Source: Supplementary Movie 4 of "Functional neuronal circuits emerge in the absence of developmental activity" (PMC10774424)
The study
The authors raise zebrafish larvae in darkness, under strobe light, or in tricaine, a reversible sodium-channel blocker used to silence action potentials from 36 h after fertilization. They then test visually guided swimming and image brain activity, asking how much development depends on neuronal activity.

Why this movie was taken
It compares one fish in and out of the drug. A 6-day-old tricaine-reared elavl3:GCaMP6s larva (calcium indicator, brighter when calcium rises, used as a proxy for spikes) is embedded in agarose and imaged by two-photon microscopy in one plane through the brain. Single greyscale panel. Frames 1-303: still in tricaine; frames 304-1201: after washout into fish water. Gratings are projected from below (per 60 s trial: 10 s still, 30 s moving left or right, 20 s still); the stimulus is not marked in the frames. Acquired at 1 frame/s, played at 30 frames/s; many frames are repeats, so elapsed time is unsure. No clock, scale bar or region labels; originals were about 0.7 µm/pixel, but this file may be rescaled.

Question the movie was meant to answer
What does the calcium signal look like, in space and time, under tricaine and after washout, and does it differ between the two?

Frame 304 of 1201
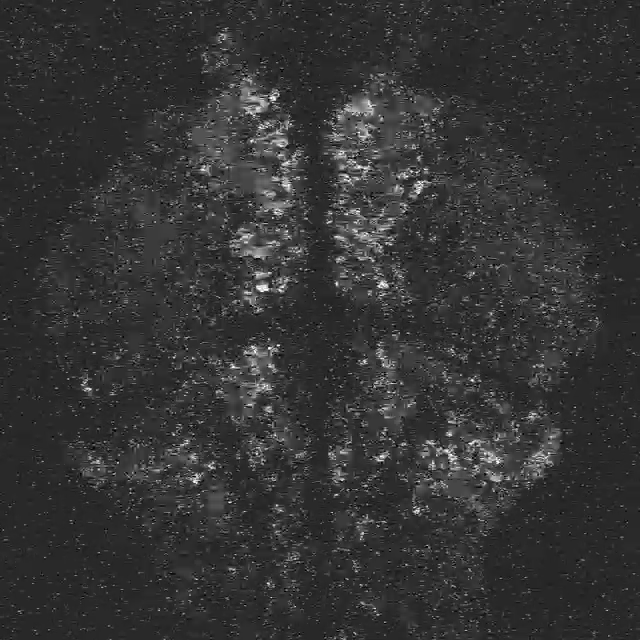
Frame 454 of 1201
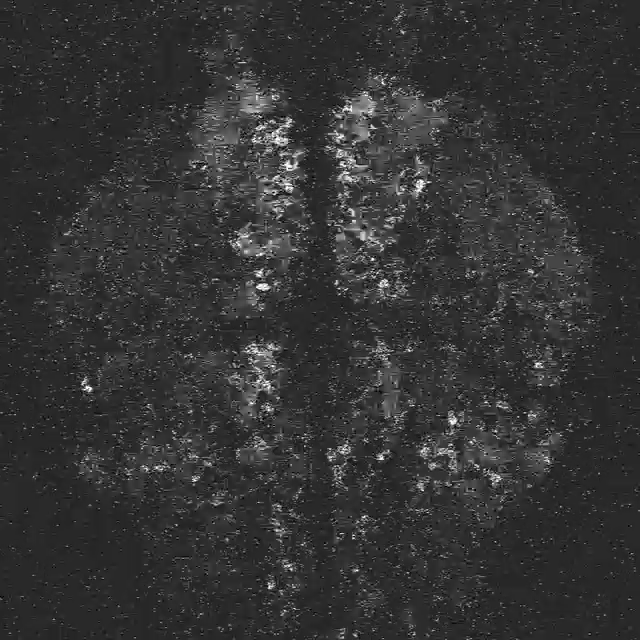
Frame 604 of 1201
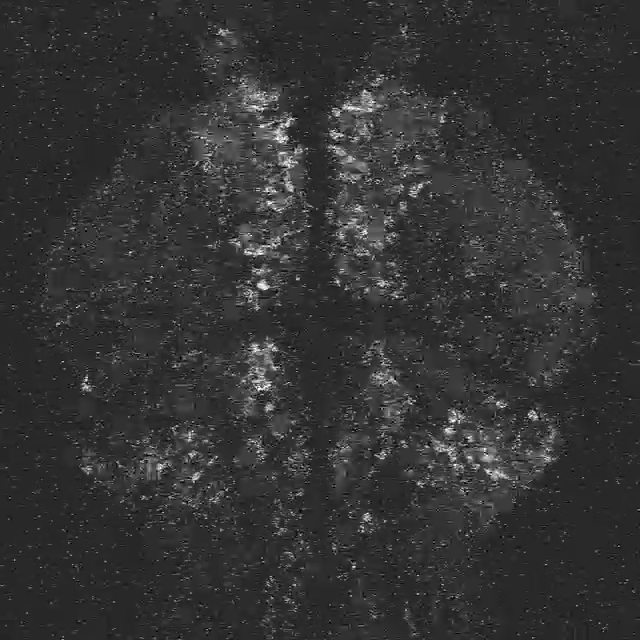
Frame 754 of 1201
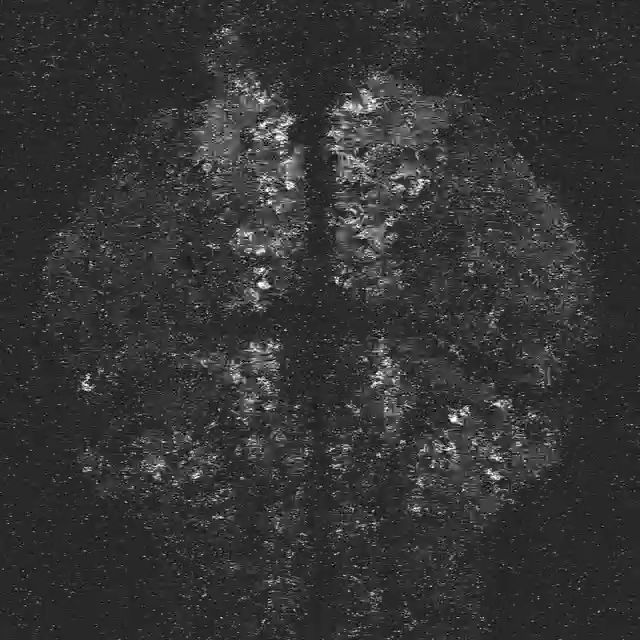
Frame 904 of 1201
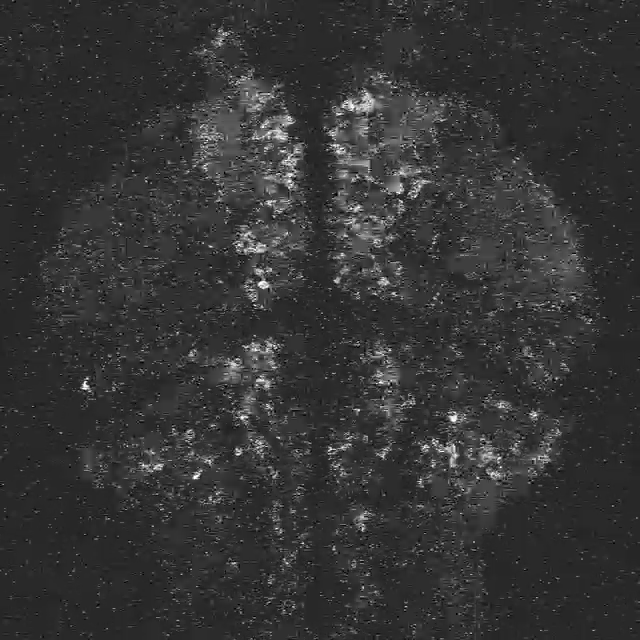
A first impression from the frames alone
Bilateral surges are frequent early after washout, then nearly stop while visual responses continue. Eight joint surges of about 10 frames occur near frames 307, 358, 409, 480, 590, 646, 790 and 853. Only one modest joint rise follows in the next roughly 350 frames, near 1195. Pretectal responses keep their size throughout, so loss of visual drive, bleaching or focus does not easily explain the decline. Inference: this could be rebound or homeostatic hyperexcitability that settles after days without spikes, or swim attempts that wane as the fish habituates to being embedded.

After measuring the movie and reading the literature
Both sides of hindbrain flash together, then stop
In one fish raised without nerve firing and then washed free of the drug, the two sides of the hindbrain (probably the cerebellum) lit up together seven or eight times and then not again for the last six minutes, while responses to moving stripes continued; what drives these flashes, and whether the drug matters, is untested.

Three decisive tests cannot be run on this material: tail recording, a never-drugged embedded fish, and a second tricaine-reared fish. The one test of movement that could be run went against a simple swimming account. What follows concerns one fish.

After four days without sodium spikes and then washout, lateral cell bands behind both tecta, with diffuse strips running backward, brighten together. Seven of seven strong surges fall at or before frame 853 (307, 358, 409, 481, 589, 646, 853), plus a weaker one at 790. Three other ROI pairs give the same eight; after 853 they give none, none and one marginal event. Each lasts about 10 s. No tricaine frame of 101 shows such a rise. Half-size surges inserted late would usually be found (85 of 97). Visual responses do not decline (8.6 then 9.4). Drift is nearly complete by 853, when a near-full surge still occurs. The silence is therefore real in this clip.

Whether it marks a changed rate is less sure. Early skew is p=0.015 for seven events and 0.028 for eight, but 0.06 without the event at the splice and 0.14 with weak events added; a gap this long somewhere has p=0.18-0.26.

The cause is untested. Position suggests cerebellar granule cells and their fibres, where motor signals are broadly represented in normal larvae (PMC6374073). The fish was apparently free to twitch: seven brief jerks appear as displaced scan bands after washout and none under tricaine. Yet none of the seven surges coincides with a jerk, no jerk brings a surge, and four jerks come after surges stop. Only every third frame was available and chance overlap is small, so a motor origin survives at about 40%, together with arousal. The idea that movement itself wanes is not supported.

Rebound excitability stays possible (about 20%). Supplementary Fig. 10i contains one tricaine-reared hindbrain trace with an early decaying peak that the text passes over. Against it, Purkinje activity rises through 45 min of washout, and lifetime-treated units recover gradually. The clip's time after washout is unknown: vision already works in its first trial, although recovery in such fish had a mean onset near 90 min.

The paper contains the footage but, in what I read, not the surges. The remaining novelty is seven or eight events in one fish. It earns a follow-up with tail tracking and a normally reared control, not a claim about silenced brains.

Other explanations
1. Rebound or homeostatic hyperexcitability that settles (about 20%). For: one tricaine-reared hindbrain trace in Supplementary Fig. 10i peaks near 9 just after washout and falls to about 3; no 1 h-tricaine trace does. Surges persist without detected movement and fade while jerks continue. Against: time since washout unknown; that trace may be another fish or exchange movement; Purkinje EPSPs and spikes rise through 45 min of washout, though after hours, not days, of drug; no control fish.
2. Internal events of another kind (state change or non-visual sensory input) with no link to drug or movement (about 20%). For: not stimulus-locked, no matching jerks. Against: nothing positive supports it.
3. Decline is chance clustering of a steady low rate (about 15%; concerns only the decline). For: gap p=0.18-0.26, p=0.06 without 307, p=0.14 with weak events. Against: p=0.015-0.028 for mean time; amplitude falls.
4. Focus drift (about 3%). For: 3.5 px in-plane drift; cerebellar image correlation with the first window falls to 0.89. Against: drift nearly over by 853, when the surge is 74% (left) and 91% (right) of the first.
5. Motion or codec brightening (about 1%). Against: 0 of 7 jerks gives a surge; no alignment with the 30/60-frame codec steps.
6. Habituating visual response (about 1%). Against: not stimulus-locked.

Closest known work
PMC10774424 (source, opened): same clip, 'coordinated activity', uncommented early hindbrain peak in Supplementary Fig. 10i. Not described there: surges or their stopping.
PMC6374073 (nearest outside paper, opened, passages): larval Purkinje and granule signals dominated by motor context, including spontaneous swims. Same probable region; differs in normal rearing and measured motor output. What is left as new: 7-8 bilateral surges and a late silence in one fish released from tricaine.
PMC6134141 (opened, passages): restrained larvae with tail recording; motor clusters, and cerebellar cells suppressed during motion. No drug history.
PMC11255392 (opened, passages): granule cells respond to luminance; sensory-driven, unlike these surges.
PMC11458748 (opened, passages): brain-wide calcium during tricaine; says activity during recovery still needs study; no washout bursts in passages read.
PMC1933594 (not opened, abstract): TTX homeostasis in rat hippocampus.
PMC12889612 (not opened, abstract): futility-induced passive state in larvae.
Knogler et al. 2017 (granule cells): cited in checks, not found to open.

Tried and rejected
- Movement marks the surges: frame-wise p=0.001 did not survive an event-level test (p=0.18); jerk detector gives 0 of 7 overlap. My earlier motor reading is lowered from 60% to 40%.
- Waning movement explains the silence: not supported, 4 of 7 jerks are late.
- Stimulus locking: p=0.16.
- Loss of late sensitivity: 85 of 97 injected half-size surges found.
- Bleaching: baselines do not fall.
- 1195 as a ninth full surge: rejected in neuropil ROIs; one-sided in somata.
- Late left-right decoupling: correlation outside surges unchanged.
- First registration script failed; replacement recovered a +2,+1 px shift as 2.01, 0.86.
- Searches found no report of washout bursts after chronic silencing in zebrafish.

